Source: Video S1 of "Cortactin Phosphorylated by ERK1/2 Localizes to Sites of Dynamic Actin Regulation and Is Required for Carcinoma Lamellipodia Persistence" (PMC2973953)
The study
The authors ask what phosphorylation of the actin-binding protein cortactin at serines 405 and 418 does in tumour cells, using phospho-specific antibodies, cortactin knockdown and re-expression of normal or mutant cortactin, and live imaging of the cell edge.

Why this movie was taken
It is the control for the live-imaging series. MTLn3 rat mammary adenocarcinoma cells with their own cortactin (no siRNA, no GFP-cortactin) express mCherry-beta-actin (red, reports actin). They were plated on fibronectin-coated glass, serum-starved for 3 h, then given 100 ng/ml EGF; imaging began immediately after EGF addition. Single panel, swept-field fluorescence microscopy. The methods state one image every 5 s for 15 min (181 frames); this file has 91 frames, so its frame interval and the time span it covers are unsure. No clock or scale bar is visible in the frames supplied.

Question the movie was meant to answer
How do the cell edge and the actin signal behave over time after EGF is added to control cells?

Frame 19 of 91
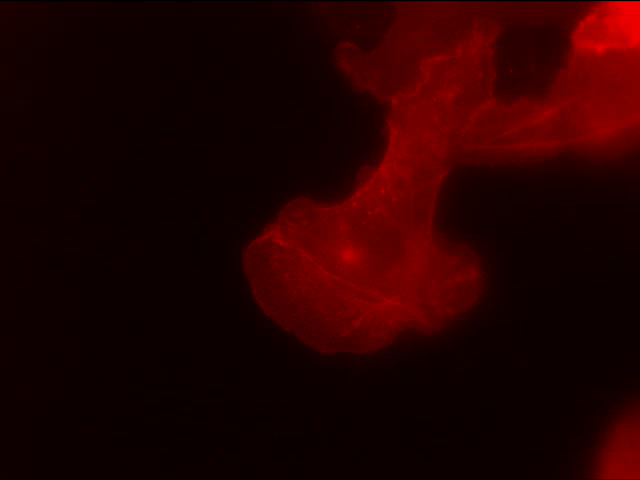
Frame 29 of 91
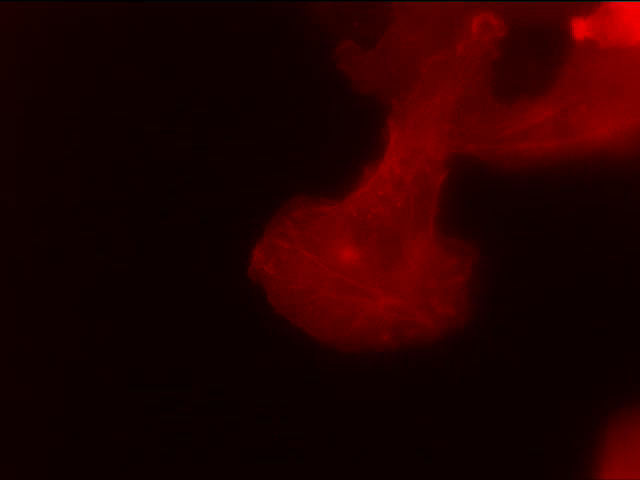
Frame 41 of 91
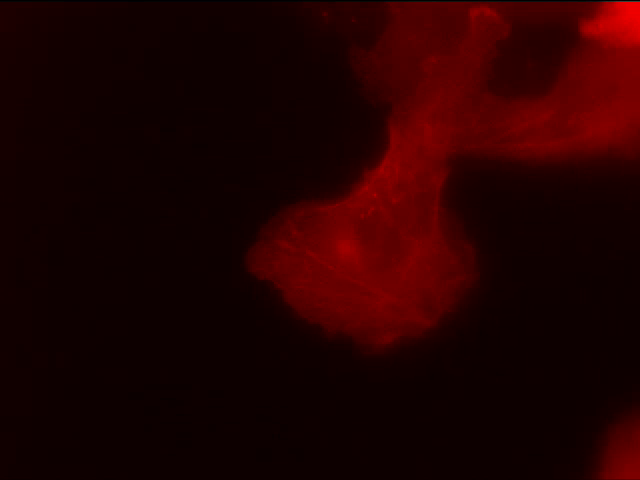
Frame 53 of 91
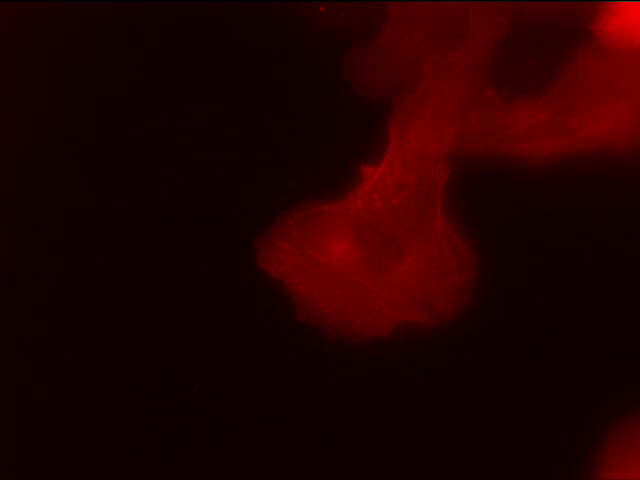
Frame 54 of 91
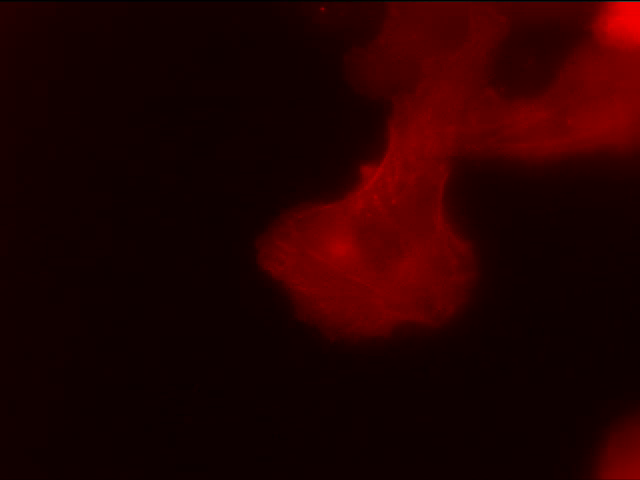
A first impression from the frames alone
A small sheet or knob regrows repeatedly at the same site outside a stable actin cable. Frames: a bulge is present at about 16-24, a knob grows and persists at about 42-62 and shrinks by 65-70, and another grows at about 76-80 and shrinks by 83. By eye, all three leave nearly the same stretch of edge and are most prominent about 30 frames apart. The cable at the base keeps its curve, and neighbouring edge stays quieter. The notes describe these episodes but never link them as a recurrent site. Established: lamellipodial edges can show excitable protrusion-retraction cycles. Inference: a fixed local cue (an adhesion, a curvature-sensing Rac/WAVE site, or delivery from the nearby puncta) may reset one small excitable patch independently of the main front. Three episodes are too few to prove a rhythm.

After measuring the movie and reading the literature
One edge patch bulges again, like other edges
After growth factor is added, a short stretch of one cancer cell's inward-curved side bulges out and back twice and then briefly again as the whole side spreads, but most of the cell's edge also bulges repeatedly, so nothing marks this spot as special.

The test that this claim most needed went against it. If a special spot regrows a bulge, it should recur more than other edge. Applied to the whole traced outline, the same kind of measure finds three or more episodes in 92 of 116 windows elsewhere and in 9 of 18 on the concave side; with a stricter rise, 62 of 116 against 1 of 18. The stretch ranks 23rd of 31 in edge activity, above only its quiet concave neighbours. Windows overlap and moving fronts add shape changes, so these counts are rough, but they give a special site no support.

The bulges themselves are seen, at one site in one cell. On the inward-curved left side, between body and neck, a short stretch bulges outside the actin border. Height above the flanking edge rises from near zero to 5.7 px at frame 20, falls to 1.0 px at frame 41, jumps to 4.2 px by frame 43, peaks at 4.8 px at frame 53 and is flat in frames 64-73. A third, weaker rise of 2.5 px at frame 76 appears in some windows and drops out at stricter thresholds. Actin signal just outside the edge shows three rises.

The details argue against a pacemaker. The first bulge slides about 25 px along the edge, and some windows merge it with the second. The third is swallowed by an advance of most of the concave side. Intervals are 33 and 23 frames, with no rhythm. The first coincides with the main EGF lamellipodium, which peaks at frames 17-19 in most sectors. Only the second, growing while the front retracts, looks locally triggered.

I infer ordinary transient lamellipodia or ruffles. Cause is untested: with actin alone, adhesion, curvature, Rac and vesicle delivery cannot be distinguished, although nearby puncta do not track the bulge.

The other three movies have no comparable concave side. Repeated edge bulging in general appears in all three, but an injected control merged in one of them.

The paper does not mention the site. Fig 7B's control kymogram shows two later small protrusions at the front; its timing suggests about 10 s per frame here. Repeated transient lamellipodia and travelling bulges are known (PMC3914813), as are local cycles near adhesions (PMC4167701). What is left is a location, in one cell.

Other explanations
1. Fixed local cue (adhesion, cable anchor, curvature-sensing Rac/WAVE) restarting an excitable patch: about 10%. For: episode centres agree within about 10 px once formed; episode 2 is out of phase with the front. Against: the stretch is not more active or more recurrent than other edge, episode 1 migrates, episode 3 is broad. Needed tests that cannot be run: adhesion, WAVE2 or Rac marker; other cells with such an edge.
2. Delivery from nearby puncta: about 2%. Puncta contrast does not track the bulge (r = -0.25 at zero lag, -0.31 to 0.24 over +/-12 frames). Crude test; Rab11 unavailable.
3. Bleb or out-of-focus dorsal ruffle in projection: about 2%, not excluded for single episodes (no membrane label or z-stack).
4. Imaging or codec artefact: about 1% for episodes 1 and 2 (20 frames or more, three thresholds, no drift). It could inflate episode 3.
5. True rhythm: not supported.

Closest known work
Nearest: PMC3914813 (opened, passages). Transient lamellipodia repeatedly appear and retract, with excitable actin dynamics and bulges travelling along the edge. Same behaviour; what is left as new is only its location, beside a cable on the concave side of one EGF-treated MTLn3 cell.
PMC4167701 (opened, passages): local advance-retraction cycles (about 38 s out, 28 s in) near filopodial adhesions in fibroblasts; faster, on a spreading front, integrin labelled.
PMC8942371 (opened, passages): local protrusion-retraction cycles with Rac1/RhoA activity; no fixed concave site in the passages read.
PMC8185649 (opened, passages): WAVE complex at saddle curvature; a possible curvature cue, no recurrent site in the passages read.
PMC2973953: the source (opened).

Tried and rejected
Mask top-hat maps: failed the positive control at the known site, discarded. 1D top-hat along the outline: merged episodes 1 and 2. Whole-outline chord test: went against a special site; its limits are overlapping windows, shape change at moving fronts and an injected control that merged in one of three movies. A check printed too much and was cut off, so its numbers are taken from a check. Rhythm and puncta coupling: tested, not supported.

